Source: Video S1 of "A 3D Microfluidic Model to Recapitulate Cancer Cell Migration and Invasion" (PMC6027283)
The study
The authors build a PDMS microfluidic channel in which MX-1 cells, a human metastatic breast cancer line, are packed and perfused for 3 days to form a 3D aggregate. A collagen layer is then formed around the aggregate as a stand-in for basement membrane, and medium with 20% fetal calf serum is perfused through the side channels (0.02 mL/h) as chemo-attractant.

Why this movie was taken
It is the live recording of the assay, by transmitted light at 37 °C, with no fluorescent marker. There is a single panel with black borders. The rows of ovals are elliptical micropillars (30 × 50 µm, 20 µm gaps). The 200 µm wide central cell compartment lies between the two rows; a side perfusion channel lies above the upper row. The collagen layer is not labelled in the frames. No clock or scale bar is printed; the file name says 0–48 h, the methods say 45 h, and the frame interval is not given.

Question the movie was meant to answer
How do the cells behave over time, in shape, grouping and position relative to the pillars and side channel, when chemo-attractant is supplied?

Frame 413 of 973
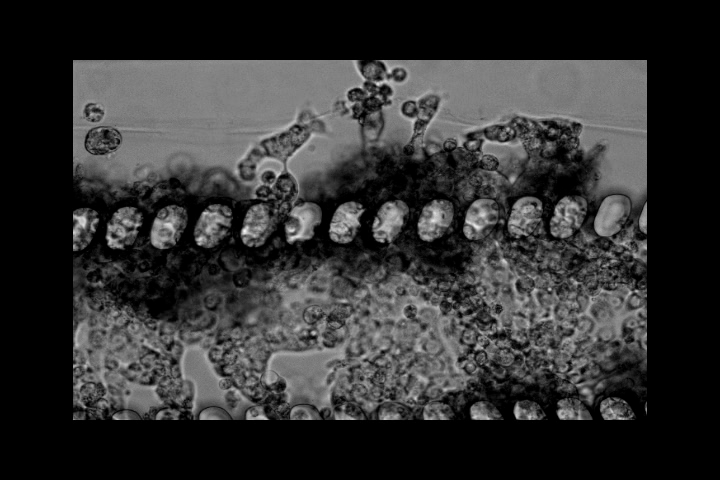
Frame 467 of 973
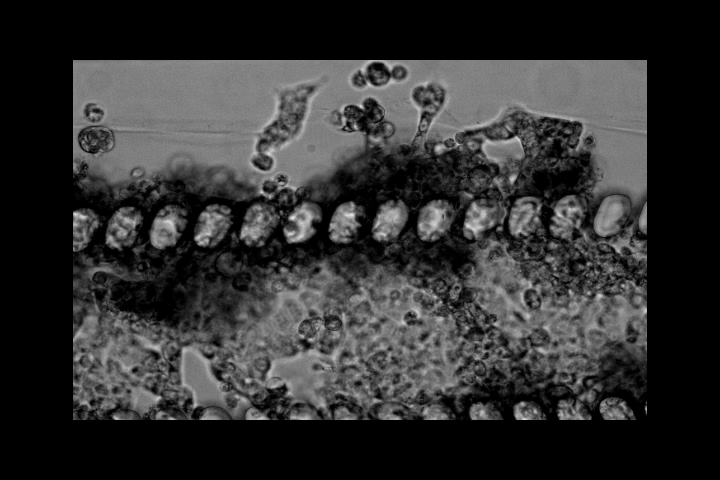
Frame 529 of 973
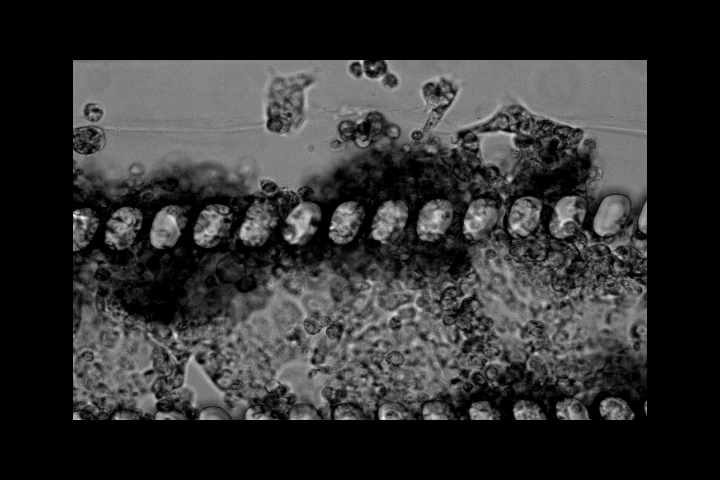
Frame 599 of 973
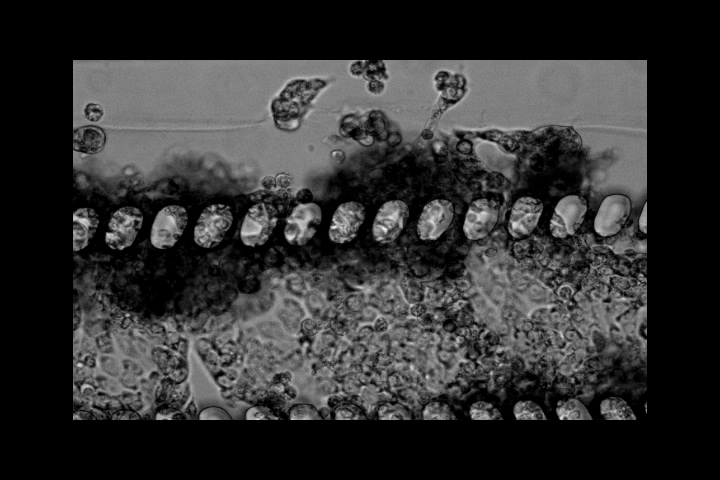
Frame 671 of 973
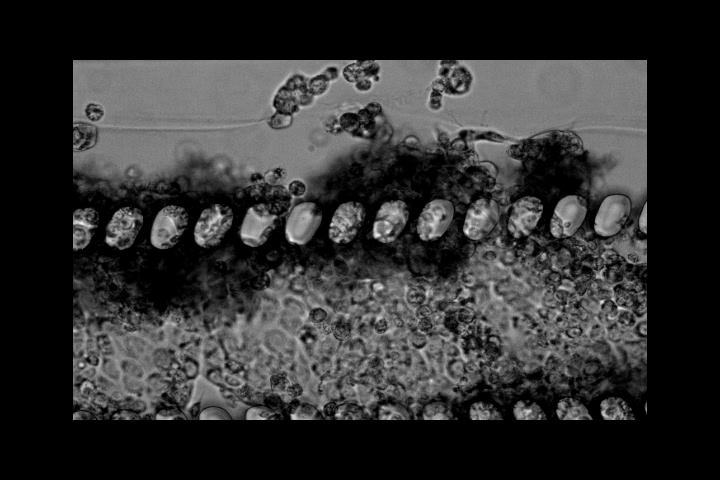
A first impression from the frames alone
Two groups detach by the same route: the rear lets go and is hauled in while the front nearly stalls. Seen: in each case a joined strand sits on a narrowing stalk, the stalk parts, and the tail then moves roughly 25-40 µm while the head advances about 10 µm or less. The first group compacts after a delay. Inference: stored contractile or elastic tension, released when a weak rear contact fails, determines when the group exits. That differs from steady leader-driven advance up a gradient. The repeat at a neighbouring site makes chance less likely, although two events cannot set a rule.

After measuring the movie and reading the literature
Two tumour cell groups reel in their tails
Two of two tracked groups of breast cancer cells left a packed mass on a narrowing stalk and drew in their rear ends further than their fronts advanced, but only one of the two did most of this after its rear let go; in the other most came before the last visible fibre was lost.

The tests that would settle the mechanism (cutting stalks, blocking myosin II, imaging actin and cadherin) cannot be run here, and the paper has no second movie. The test that could be run, the order of events, agrees with the first reader in one of two groups.

Both groups leave the aggregate on narrowing stalks, and in both (2 of 2) the rear travels about 35 pixels, roughly 35 µm, while the front travels much less. Repeated and interlaced frames were excluded; pillars and a fixed speck barely move.

In the first group a thin central thread fades at frames 435-441 without any rise of the tail. The tail cell's own contact fails at 461-467. The tail rises about 18 pixels by 473, waits until 491, then rises about 16 more by 497, with a few further pixels by 515. The front had moved fastest earlier, while tethered, and gained only about 4 pixels in the first tail step. It paused at 467-485 and advanced again, about 7 pixels, during the second step. An earlier, wider fit hid that pause. The first reader's near-stall is thus real here, but brief.

In the second group the stalk shortens from about 615. Some 27-31 pixels are complete before the last fibre disappears between 661 and 665, and about 6 follow. The head advances 9-11 pixels during shortening and about one afterwards. Most hauling-in therefore precedes final parting. A hidden partial release of the broad foot near 615 is not excluded, and the stalk trackers swap cells near 635-641.

Seen: positions and order. Untested: cause. The simplest account is that fronts extend, sticky rears lag, and rears are reeled in over tens of minutes. Release of stored tension fits the first group's first step and its front pause, and the slowing of the second head, but not the silent loss of the first thread, the later second step, or the second group's order. Two events that differ in order do not support tension release as the timer of exit. Steady advance of the front is, however, also ruled out in these two groups.

The source paper's Fig. 2A shows both groups and marks the first as a collective mover; neither text nor figures describe stalks or rear timing. The nearest paper opened, PMC6137025, already reports group detachment on stalks in ovarian cancer organoids. Contraction before detachment, ending in a tether, is reported for Drosophila germ cells in PMC7479147, and active rear retraction of single cancer cells in PMC6863396. What remains new is the head and tail tracking of two MX-1 groups.

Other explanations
1) Stored contractile or elastic tension, released when a weak rear contact fails, sets the exit time: ~20%. For: event 1's first tail step starts at contact loss while the front gains only ~4 px and then pauses; the strand had been lengthening before; event 2's head slows after parting. Against: no tail response when event 1's first thread was lost; a second ~16 px tail step with no visible break; event 2 mostly shortened before final parting. Not excluded: an unseen partial release of event 2's broad foot from ~615. Images minutes apart cannot resolve elastic recoil.
2) The mass below recedes from the groups: ~5%, contributory. For: the upper edge of the cells below drops ~10 px over 413-465 (event 1 kymograph). Against: it cannot move the tail upward.
3) Steady leader-driven advance: ~3%. Against: front speed in event 1 ranges from about -9 to +0.5 px per 10 frames, and event 2's head moves mainly during shortening. This part of the first reader's contrast holds.
4) Perfusion drag, stage or focus movement: ~2%. Motion is across the channel; speck and pillars stay put.

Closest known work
Nearest: PMC6137025 (opened, passages). Live ovarian cancer organoids, 85 OV90 detachment events, 49% by groups; stalks join leaving cells to the parent mass in single and group events, and the final step is described as a single-cell detachment. Same: groups leaving on a stalk. Differs: cell type, no chemo-attractant channel; the passages read give no head/tail tracks.
PMC7479147 (opened, passages): Drosophila germ cells; posterior myosin pulls on contacts until release, contraction precedes detachment, and remaining foci form a tether that is tugged into the tail or snapped off. Same: order as in event 2. Differs: single cells in an embryo, myosin imaged.
PMC6863396 (opened, passages): RhoA-driven rear retraction of single cancer cells in 3D matrix. Same: rear retraction as its own phase. Differs: single cells, molecular data.
PMC11078555 (opened, passages): contractility modes and escape from breast cancer spheroids; no stalk kinetics in passages read.
PMC9184589 (abstract only): CD44 and collective detachment in breast cancer.
Left as new: only head and tail tracks of two MX-1 groups.

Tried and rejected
My own earlier statement that the front does not stall in either event was wrong: finer windows show a pause at 467-485 in event 1, and event 2's head gains only ~1 px after 655. The first automatic tail track drifted off the cell, and its front-tip coordinate was contaminated by the neighbouring cluster and thread; both were discarded. Edge measures with the strictest width and threshold scatter and were not relied on. Event 2's stalk trackers swap cells near 635-641, so the kymograph and grid readings carry the order. The cluster near x 370 was looked at as a third case and gave no clear haul-in. Micrometre values are approximate because horizontal and vertical calibrations disagree.

